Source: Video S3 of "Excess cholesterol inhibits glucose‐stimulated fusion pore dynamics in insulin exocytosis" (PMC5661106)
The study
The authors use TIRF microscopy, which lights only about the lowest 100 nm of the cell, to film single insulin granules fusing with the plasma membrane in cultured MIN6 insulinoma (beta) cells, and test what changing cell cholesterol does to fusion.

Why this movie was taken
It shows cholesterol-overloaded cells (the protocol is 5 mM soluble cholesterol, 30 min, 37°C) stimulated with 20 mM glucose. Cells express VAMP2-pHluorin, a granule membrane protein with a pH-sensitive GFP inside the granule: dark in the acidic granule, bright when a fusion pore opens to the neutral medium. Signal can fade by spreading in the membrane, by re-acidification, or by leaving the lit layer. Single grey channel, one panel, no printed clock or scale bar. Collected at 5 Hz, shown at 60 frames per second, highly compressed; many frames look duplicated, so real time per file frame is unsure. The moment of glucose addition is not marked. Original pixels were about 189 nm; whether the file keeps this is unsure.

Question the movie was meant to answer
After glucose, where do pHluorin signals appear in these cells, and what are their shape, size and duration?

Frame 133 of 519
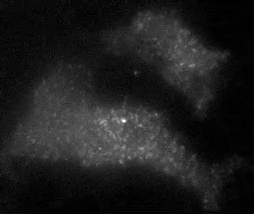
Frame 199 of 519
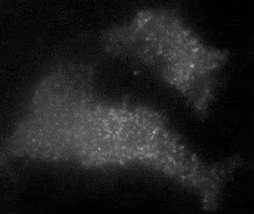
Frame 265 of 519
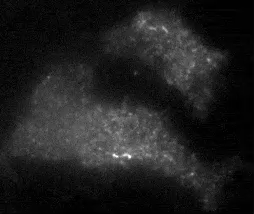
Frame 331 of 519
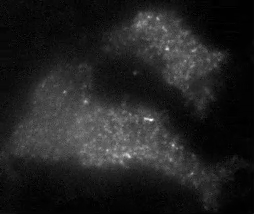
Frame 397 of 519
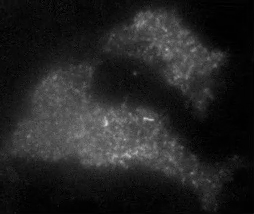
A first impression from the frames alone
Elongated compartments become neutral along their whole length almost at once, so the VAMP2-bearing membrane was probably elongated before fusion. The notes record the arc (four to five spot widths) and the bent signal each lighting along their full length within two frames. VAMP2 spreading from one point would be expected to lengthen gradually, whereas protons can leave a continuous lumen quickly. Inference: VAMP2 was already spread along an acidic, pre-joined multigranular compartment or acidic tubule, rather than tubulating after pore opening. An acidic endosomal or lysosomal tubule that carries VAMP2 is an alternative to insulin granules. Near-simultaneous opening of neighbouring granules is also possible.

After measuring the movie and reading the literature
Long compartments light up almost at once
In cholesterol-loaded insulin cells, two bright structures about 2.5 micrometres long lit along their whole length within about 0.4 seconds, which suggests the compartments were already long when they opened, as the authors themselves concluded.

Insulin granules carrying VAMP2-pHluorin are dark until a fusion pore lets the medium neutralise them. The first reader saw two long signals light along their length almost at once and inferred that the membrane was elongated before fusion.

The deciding tests, a cargo seen before the flash, organelle markers and faster imaging, cannot be run here. What can be measured supports the reader with limits. Printed times in Figure 5A match file frames at 0.2 s each. The arc starts at frame 203, not 207, already elongated, and one frame later all its thirds are at 0.92-0.99 of a later plateau. The bent signal starts at 335 and fills within two frames. So 2 of 2 named signals pass. Across 11 long sites in this movie, 6 fill within one frame of onset and 9 within two, fewer (about 7) against a later plateau. The bar near frame 298 is faint from 296 and full only at 299; the frame 457 body is slower and changes shape.

A fixed pool of VAMP2 entering one end of a 2.5 um tube would leave its far third nearly dark one frame later, unless it diffused at roughly 5-10 um2/s, well above usual values (general knowledge). For the arc this favours a compartment that was long already. Against a wholly static picture, several sites and the S4 line have one part overshooting before it settles. Very fast serial granule fusion is not excluded, and an endosomal tubule is not distinguished.

I first thought lighting ran from one end. Against pre-flash noise it looked strong, but 14 of 49 compact flashes show an end difference of 0.2 or more in their first frame, and the arc's is 0.28. I keep the idea only for S4, one event, where the upper end leads in the video and in the published montage.

Controls are thin. S4 repeats the phenomenon, S2 does not show it (0 of 3), and untreated S1 gave none convincing among 110 detections. That is one untreated movie; the paper's own count, over more cells, points the same way (Figure 5G).

The conclusion is already the authors'. Both events are Figure 5A iii and vi. They say the S4 structure 'became fluorescent all at once', show joined granules by EM, and state that multiple granules 'fused together prior to forming a single exocytic fusion pore'. Figures 4 and S1 concern point-like events. What remains is a fill time and a diffusion bound, a small addition to a reported result.

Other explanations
(1) Very rapid serial granule-to-granule fusion after the first opening. For: S4 lights from its upper end, and the frame 344 site and the bar fill unevenly. Against: arc elongated in frame one and full in frame two. About 12%; not excluded at 5 Hz.
(2) Neighbouring granules opening independently within a frame or two. For: beaded profiles; frame 344 may be separate spots. Against: continuous curved lines. About 5%.
(3) VAMP2 spreading, or a tubule growing, from one pore. For: overshoots at several sites, S4 lighting from one end, shape change at 457. Against: needs D of 5-10 um2/s, or growth above about 6 um/s, for the arc (a check and inference). About 5%.
(4) A neutral tubule or membrane fold moving into the lit layer. For: the authors invoke exit and re-entry for panel vii. Against: abrupt onset in place. About 3%.
(5) Endosomal, lysosomal or recovered kiss-and-run tubule. Compatible with the main explanation; about 20% as identity. Untested in one channel.
(6) Codec or camera artefact. For the shapes: under 3%, since published montages show them. For first-frame gradients in S3 it is a live rival: compact flashes show similar end differences.

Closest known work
PMC5661106 (source, opened): same two events and same conclusion. Left over: only numbers for along-length fill time and a diffusion bound.
PMC11795275 (opened, passages): nearest other paper; defines multivesicular (joined before) versus sequential compound exocytosis in human beta cells with tPA and NPY probes. Same distinction, different probe; no tubular pHluorin events in the passages returned.
PMC5681557 (not opened, abstract): granule-granule fusion in mast-cell compound exocytosis.
PMC3843139 (not opened, abstract): cholesterol and Weibel-Palade body fusion; shared manipulation, different granule and assay.

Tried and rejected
Withdrawn from my first version: a directional sweep as a shared property of the arc and bar, and a speed estimate from first-frame brightness. The compact-flash null (n 49, median end difference 0.12, 90th percentile 0.41, maximum 0.89) does not support them. Also withdrawn: 'under 0.4 s' for the bar, which starts at 296. Point flashes have partial first frames as well (median 0.56, n 165), so a dim first frame is not slow opening. Compact flashes are short, so this null is imperfect for 13 px structures. Failed or misplaced attempts: arc crop in a check, bright-body crop in a check, script in a check. Pre-flash on/off brightness was uninformative. S1's two flagged events were rejected by eye.

